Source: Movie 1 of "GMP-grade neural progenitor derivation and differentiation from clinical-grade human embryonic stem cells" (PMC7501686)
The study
The authors adapt a research-grade protocol for making neural progenitors from human embryonic stem cells (hESCs) to reagents suitable for clinical use (GMP-grade), and test each step.

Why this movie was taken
It follows the neural induction step. hESCs (probably the H9 line, not stated for this movie) were dissociated, aggregated in microwells at 10,000 cells each to give embryoid bodies (EBs) of defined size, kept 5 days in GMP Essential 6 medium, then plated on a coated surface (laminin 521 in the final protocol; not stated for this movie) in GMP N2 neural induction medium, changed daily for 3-5 days. Label-free greyscale transmitted-light images, apparently phase contrast; no fluorescent marker. One field, with vertical seams that look like stitched tiles, inside a black border. No clock or scale bar is visible; the frame interval and total time are not stated. About 9 distinct images are spread over 107 frames.

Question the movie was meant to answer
How do plated EBs change during neural induction in GMP medium, and do neural rosettes (the morphological hallmark used to assess induction) appear, and if so where and when?

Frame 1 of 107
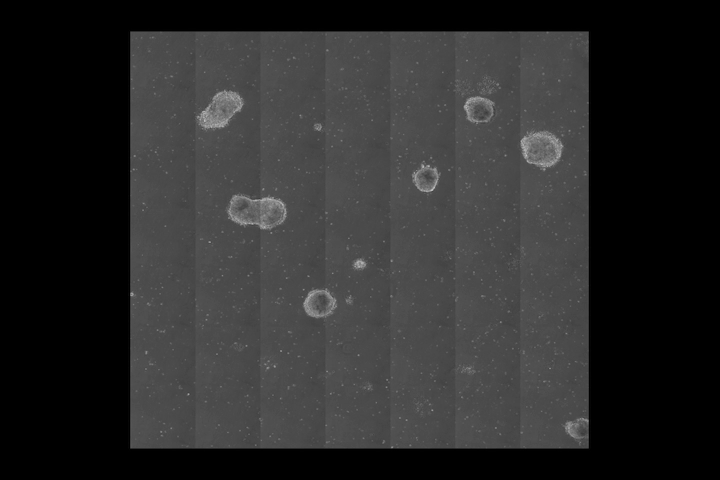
Each embryoid body here is a ball of thousands of cells derived from human embryonic stem cells, held together by cadherin junctions and now meeting a coated surface. After five days in Essential 6 many cells may already be leaving pluripotency: in adherent hESC cultures in this medium, PAX6 appears by about day 3 and rings of polarised N-cadherin by day 5 (PMC6205811). If the coating is laminin 521, the cells should grip through integrins such as α6β1, which hESC-derived progenitors use on laminin (PMC2570688), letting the ball flatten and send cells outward. Neural rosettes, a rough counterpart of the neural tube, are radial groups of such cells around a shared apical centre. The experiment asks whether GMP-grade N2 medium supports that sequence, and where rosettes arise.

At this point the bodies are still compact, early in attachment at most. Several have thick, dark centres and sharp bright rims, with no outgrowth around them. The largest round body and the elongated one look paler and rougher-edged, so they may be looser or starting to flatten. The two-lobed body is probably two aggregates fusing, since cohesive tissues merge on contact. Small clumps and scattered specks are probably shed or dead cells and debris. No rosettes are visible, although thick tissue could hide internal polarity.

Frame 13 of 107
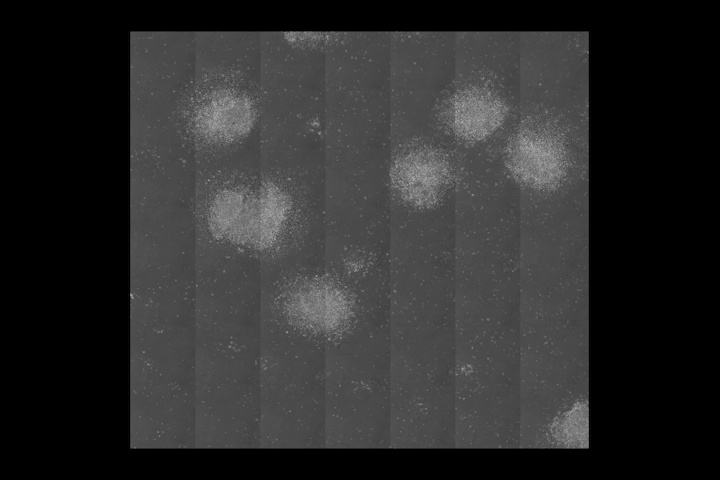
The embryoid bodies have attached and are spreading, as adhesion to the coating now outweighs the cohesion that kept them round. Each compact ball has become a broad disc, roughly twice as wide, centred close to its original position. The dark cores and sharp rims are gone, so the tissue has thinned. Redistribution of existing cells could account for much of this, with division adding an unknown share. Integrin anchorage and actin-driven protrusion at the edge probably pull the cells outward.

Cells stay dense in the middle but thin into a loose, uneven fringe, suggesting that edge cells are loosening their junctions and migrating. Whether they are early neural or non-neural cells cannot be told here. The two-lobed body has spread while keeping a notch, so attachment probably outpaced full fusion. The paler bodies gained proportionally less width, consistent with an earlier start to flattening. No rosettes are resolvable yet, so spreading precedes any visible radial organisation.

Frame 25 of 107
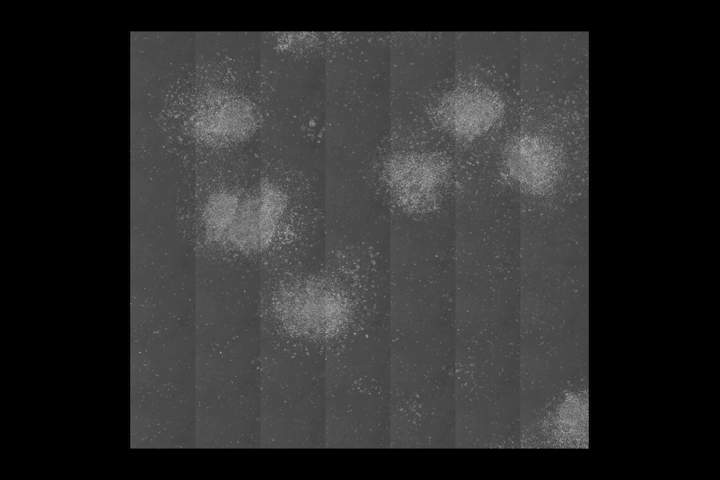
The embryoid bodies are separating into two zones: a cohesive centre that in most has nearly stopped widening and an outer population that keeps dispersing. Most dense discs change little in area, while the lower central one still grows by about a third, so anchorage and cohesion have not balanced everywhere yet. Around all of them the halos broaden into scattered, individually visible cells. Probably the central cells keep strong cadherin junctions while edge cells gain traction on the coating and lose neighbour contacts. These migrants could be neural crest-like, non-neural or simply loosened progenitors; morphology cannot tell.

The halos are lopsided, but not all in one direction: cells leave the upper-left body mainly on its outer side, toward the left edge of the field, and the right-hand and lower central bodies mainly up and to the right. A single medium flow is therefore a poor explanation; local coating or neighbours may matter more. Halos of neighbouring bodies now begin to meet.

In the two-lobed body the notch has deepened between dense lobes, further evidence that anchorage is resisting rounding into one mass. A small, slightly denser rounded patch has appeared at the upper edge of the right-hand core. The dense centres, where an epithelium could polarise, show no resolvable rosettes yet.

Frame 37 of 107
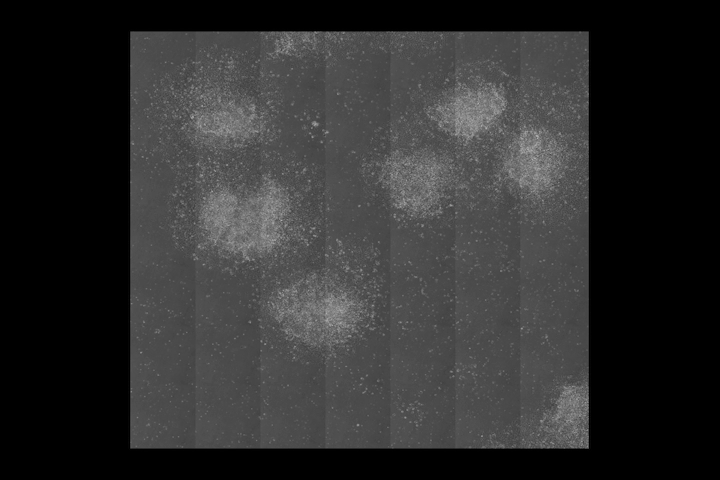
The embryoid bodies continue to trade cells between a cohesive core and a migrating fringe, now with clearer differences among them. In the upper-left body, the dense zone has narrowed into a flatter oval while the tissue on its broad-halo side has loosened, so some core cells have probably spread or moved out into the fringe. The upper-right body instead keeps a compact, sharply bounded core, perhaps through stronger cell-cell cohesion or actomyosin tension. The lower central body has widened modestly; its denser side begins at a tile seam, so that asymmetry may be partly an imaging effect.

Outgrowth from neighbouring bodies increasingly shares the same ground, though wide areas remain sparse. Migration probably drives this, with division possibly contributing.

The two-lobed body keeps its notch, about as deep as before, above a continuous bridge of tissue. The lobes have therefore joined at their base without rounding up into one mass, as expected if the attached edges hold them apart. The rounded dense patch at the upper edge of the right-hand body has become more distinct and sits slightly farther from the core's centre. It shows no resolvable lumen or radial cells, so rosettes remain unconfirmed.

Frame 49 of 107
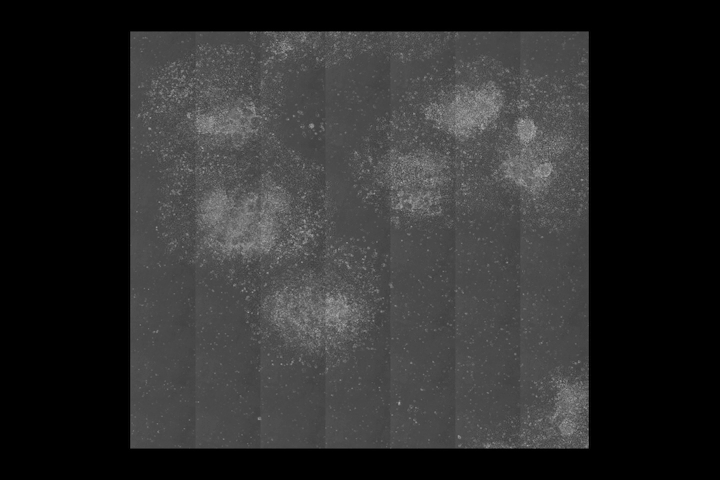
The embryoid bodies are now reorganising internally, with their cells gathering into small cohesive domains. In the right-hand body, the rounded patch noted earlier has become a sharply bounded island beyond the core's edge as the tissue between them thinned, and a second round domain with a distinct rim has appeared lower in the same body. A similar round structure appears in the corner body. In the upper-left core, cells are packing densely at one end.

The other end of that core, the lower part of the central body, and the bridge and lower edge of the two-lobed body have become patterned by small, ring-like outlines around darker centres. This would fit cells polarising into neuroepithelium, with N-cadherin junctions and apical actomyosin drawing neighbours together around shared centres. The small rings are the best rosette candidates so far; the larger islands may be too big to be single rosettes. Without visible lumens or radial cells, gaps in a cell mesh, compacted progenitor clusters or cysts remain possible.

Timing differs between bodies: the upper-right and lower central cores remain largely unpatterned, while outgrowth around the upper-left body has spread further.

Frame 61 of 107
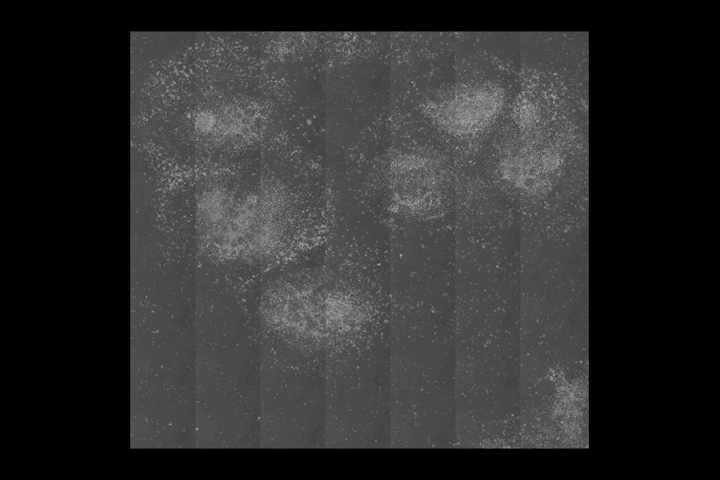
The embryoid bodies keep their ring-like patterning while the larger cohesive domains shift and remodel. In the upper-left core the ring outlines persist at the same end, and those along the bridge and lower edge of the two-lobed body are still in place. In the lower central-body tissue some outlines have merged into an irregular dense strand, but rings remain on one side of it. Persistence at fixed sites favours organised epithelium over chance gaps between moving cells, although no radial cells or lumens are resolved.

The larger domains behave differently. The right-hand body's island has moved farther from its core and softened, and the rimmed domain has shifted to the body's outer edge and lost its clear rim. These clusters seem to be carried or pulled outward, perhaps by traction of surrounding migrants, while loosening. The corner body's round structure has become faint. At the densely packed end of the upper-left core, cells have condensed into a distinct round domain, and a dense band has gathered along the upper edge of the central body.

Outgrowing cells have formed a narrow band beside the two-lobed body where it faces the lower central one, leaving a sparse gap between them. Adhesion, crowding or mutual repulsion could explain this. The upper-right core remains compact and unpatterned.

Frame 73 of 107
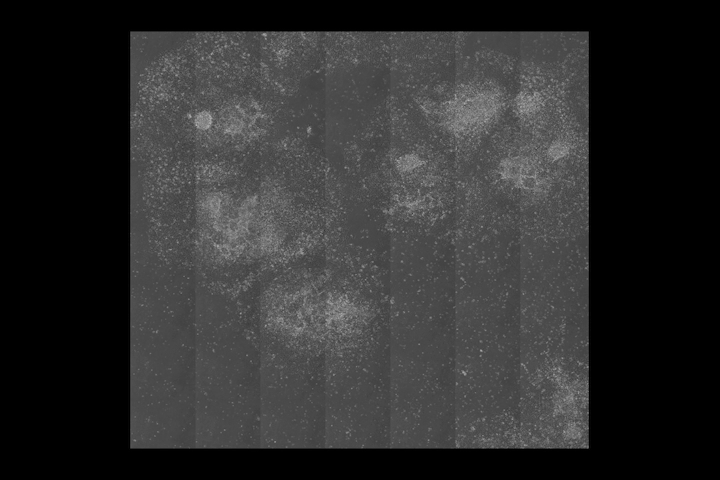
The embryoid bodies are condensing at their margins while the ring-like pattern holds inside their cores. The upper-left domain has become rounder, sharper and almost detached from its paler core, and the dense band at the upper edge of the central body has drawn together into an island apart from the looser tissue below. Within one lobe of the two-lobed body a faintly rimmed oval has appeared. Stronger cadherin adhesion and actomyosin contraction could sort cohesive progenitors from migratory neighbours this way.

The right-hand body's two domains have continued outward. The upper one is now a loose patch well clear of the core, and the formerly rimmed one has recondensed as a separate island beyond the edge. The corner body's round patch is distinct again.

Ring outlines remain at the same sites in the upper-left, central and two-lobed bodies, which supports stable epithelial units. The right-hand core has built thin, branching ridges around a small gap that was already faintly visible. These could be folded or polarised neuroepithelium, but contracting cell cords would look similar, and a tile seam crosses them. A fainter ridge crosses the previously unpatterned upper-right core. Without resolved radial cells, none is a confirmed rosette. The band beside the two-lobed body keeps its place and the sparse gap remains; its lower contrast is shared by outgrowth everywhere, so loosening cannot be inferred.

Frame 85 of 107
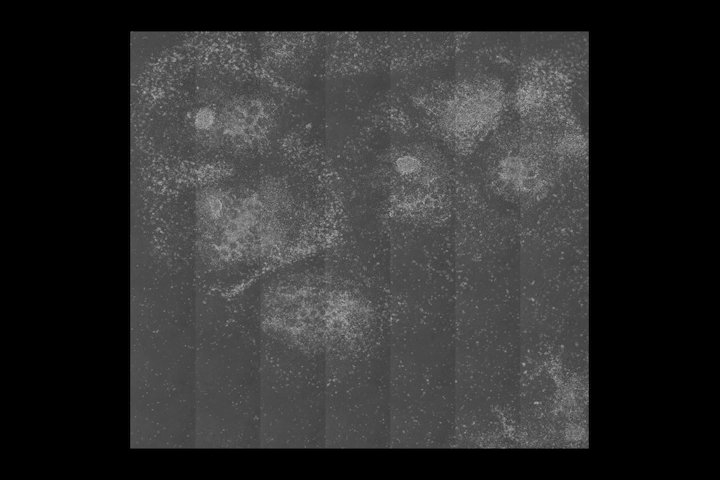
The embryoid bodies now show their ring-like pattern more clearly and in more places, while some marginal domains consolidate and others disperse. Outlines with darker centres have sharpened at sites already patterned in the upper-left, central and two-lobed cores, and now also appear in the lower central body. Their growing clarity at fixed positions fits neuroepithelial cells maturing around shared centres, although stable gaps in a cell mesh would look similar. The upper-right core is only beginning to look mesh-like. In the right-hand core the ridges persist in shortened form around the same gap, beside a rounder dense area.

The central body's island has become a smooth oval with a sharp, continuous rim, and the upper-left domain persists, so cohesive clusters can be stable. The oval within one lobe of the two-lobed body has gained a bright, curved rim. By contrast, the right-hand body's two displaced domains have spread into neighbouring outgrowth, so not every cluster stays cohesive after leaving its core.

The band of outgrowing cells between the two-lobed and lower central bodies has lengthened along the same line, and the sparse gap still separates it from the lower central body. Mutual repulsion between the two outgrowths, or a local difference in the coating, could maintain this border. Outgrowing cells look brighter throughout the field, which may reflect rounding or focus more than regrouping.

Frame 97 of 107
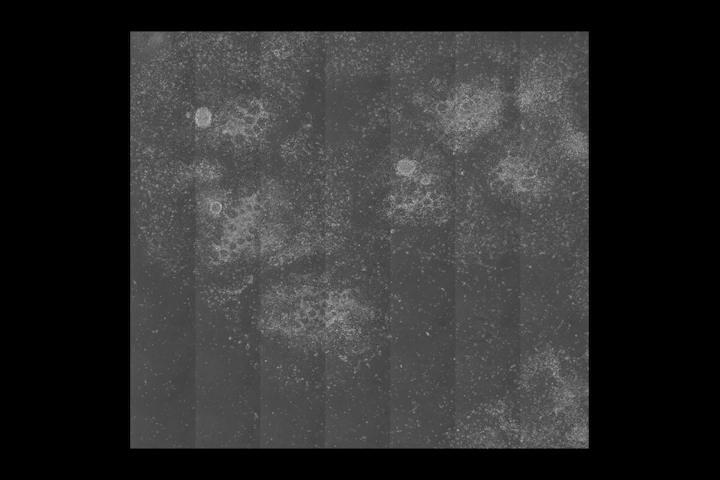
The embryoid bodies now carry their clearest pattern of small ring-like units, the strongest sign so far of neural rosette formation. Dark rounded centres framed by brighter walls stand at the same sites as before in the upper-left, central, two-lobed and lower central cores, and a few outlines now appear in the late upper-right core. In the two-lobed body they fill the bridge, which is denser than either former lobe. Neighbouring centres lie roughly a third of a small plated ball's width apart. A ball of 10,000 cells should be about 25 cells across, so each unit is probably several cells wide. Persistence in cohesive tissue favours neuroepithelial cells polarised around shared apical centres over chance gaps, but size and spacing alone would not distinguish them from a cell mesh. Radial cells and lumens are still unresolved.

In the two-lobed body, the curved rim has closed into a smaller, complete ring, perhaps a contracting cyst or vesicle. The two compact islands persist, and a smaller round domain sits beside the central one. The right-hand core keeps a short ridge and few convincing rings.

Outgrowing cells now occupy most of the upper field. The band facing the lower central body is fainter, as is outgrowth elsewhere, but parts remain on the same line and the sparse gap persists, so the two outgrowths still have not fully merged.

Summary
Embryoid bodies convert from cohesive balls into spread, patterned tissue as adhesion to the coating competes with cell-cell adhesion. No clock is given, so timing is by frame. At frame 1 the bodies are compact. By 13 they have flattened into discs 1.5 to 2 times as wide, and by 25 each has a dense core and a halo of dispersing cells. Integrin traction probably drives the spreading and cadherin junctions probably hold the cores. The halos of neighbours mix from then on, filling much of the upper field but leaving the lower field sparse.

From 49 the cores reorganise in two ways. Small ring-like outlines appear in the upper-left, central and two-lobed cores, stay at the same sites, sharpen, and spread to other cores by 85-97. Larger round domains form at the margins. Two from the right-hand body move out of their core and loosen, while those of the upper-left and central bodies become compact, lasting islands. The pathway was thus spreading, dispersal, then stable internal patterning alongside sorting of larger clusters at the edges.

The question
The movie answers partly. Plated bodies attach, flatten and send out cells (frames 13-37), so the medium supports attachment and outgrowth. Rosette-like structures do appear, inside dense cores and not in the loose outgrowth. They are first visible at 49, persist through 61 and 73, and are clearest at 97 in the upper-left, two-lobed, central and lower central bodies. The lower central body patterns later (85), and the upper-right core later still (97). The right-hand and corner bodies show no convincing field of them. Radial cells, lumens and neural markers are not seen, so neural identity is inferred from form. Elapsed time and performance against research-grade medium cannot be judged.

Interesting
1. The ring-like units keep their positions from 49 while outgrowing cells rearrange around them, so they behave like stable epithelial units. Confidence is moderate; a fixed cell mesh is not excluded, and their spacing alone is not diagnostic. In cut colonies of human neural progenitors, spreading precedes radial order, and ROCK inhibition gives more apical centres but poorer radial organisation (PMC7593581). Inhibit ROCK here and follow ZO-1 and N-cadherin live.

2. Marginal domains have different fates. Those from the right-hand body travel about one original body width or less and disperse, while smooth islands persist beside the upper-left and central cores and one lobe of the two-lobed body forms a shrinking closed ring. They could be neuroepithelial cysts, or clusters of residual pluripotent cells, which would matter for clinical safety. The structures are clear but their identity is a guess. Stain for PAX6, SOX1, OCT4 and ZO-1, with confocal sections.

3. Outgrowth from the two-lobed body forms a band from 61 to 97 along a sparse gap facing the lower central body, although other halos mix freely. Contact repulsion or a local flaw in the coating could hold this border. Confidence is moderate for the border, low for the cause. Image the coating, track single cells, and type migrants with SOX10 and PAX6.

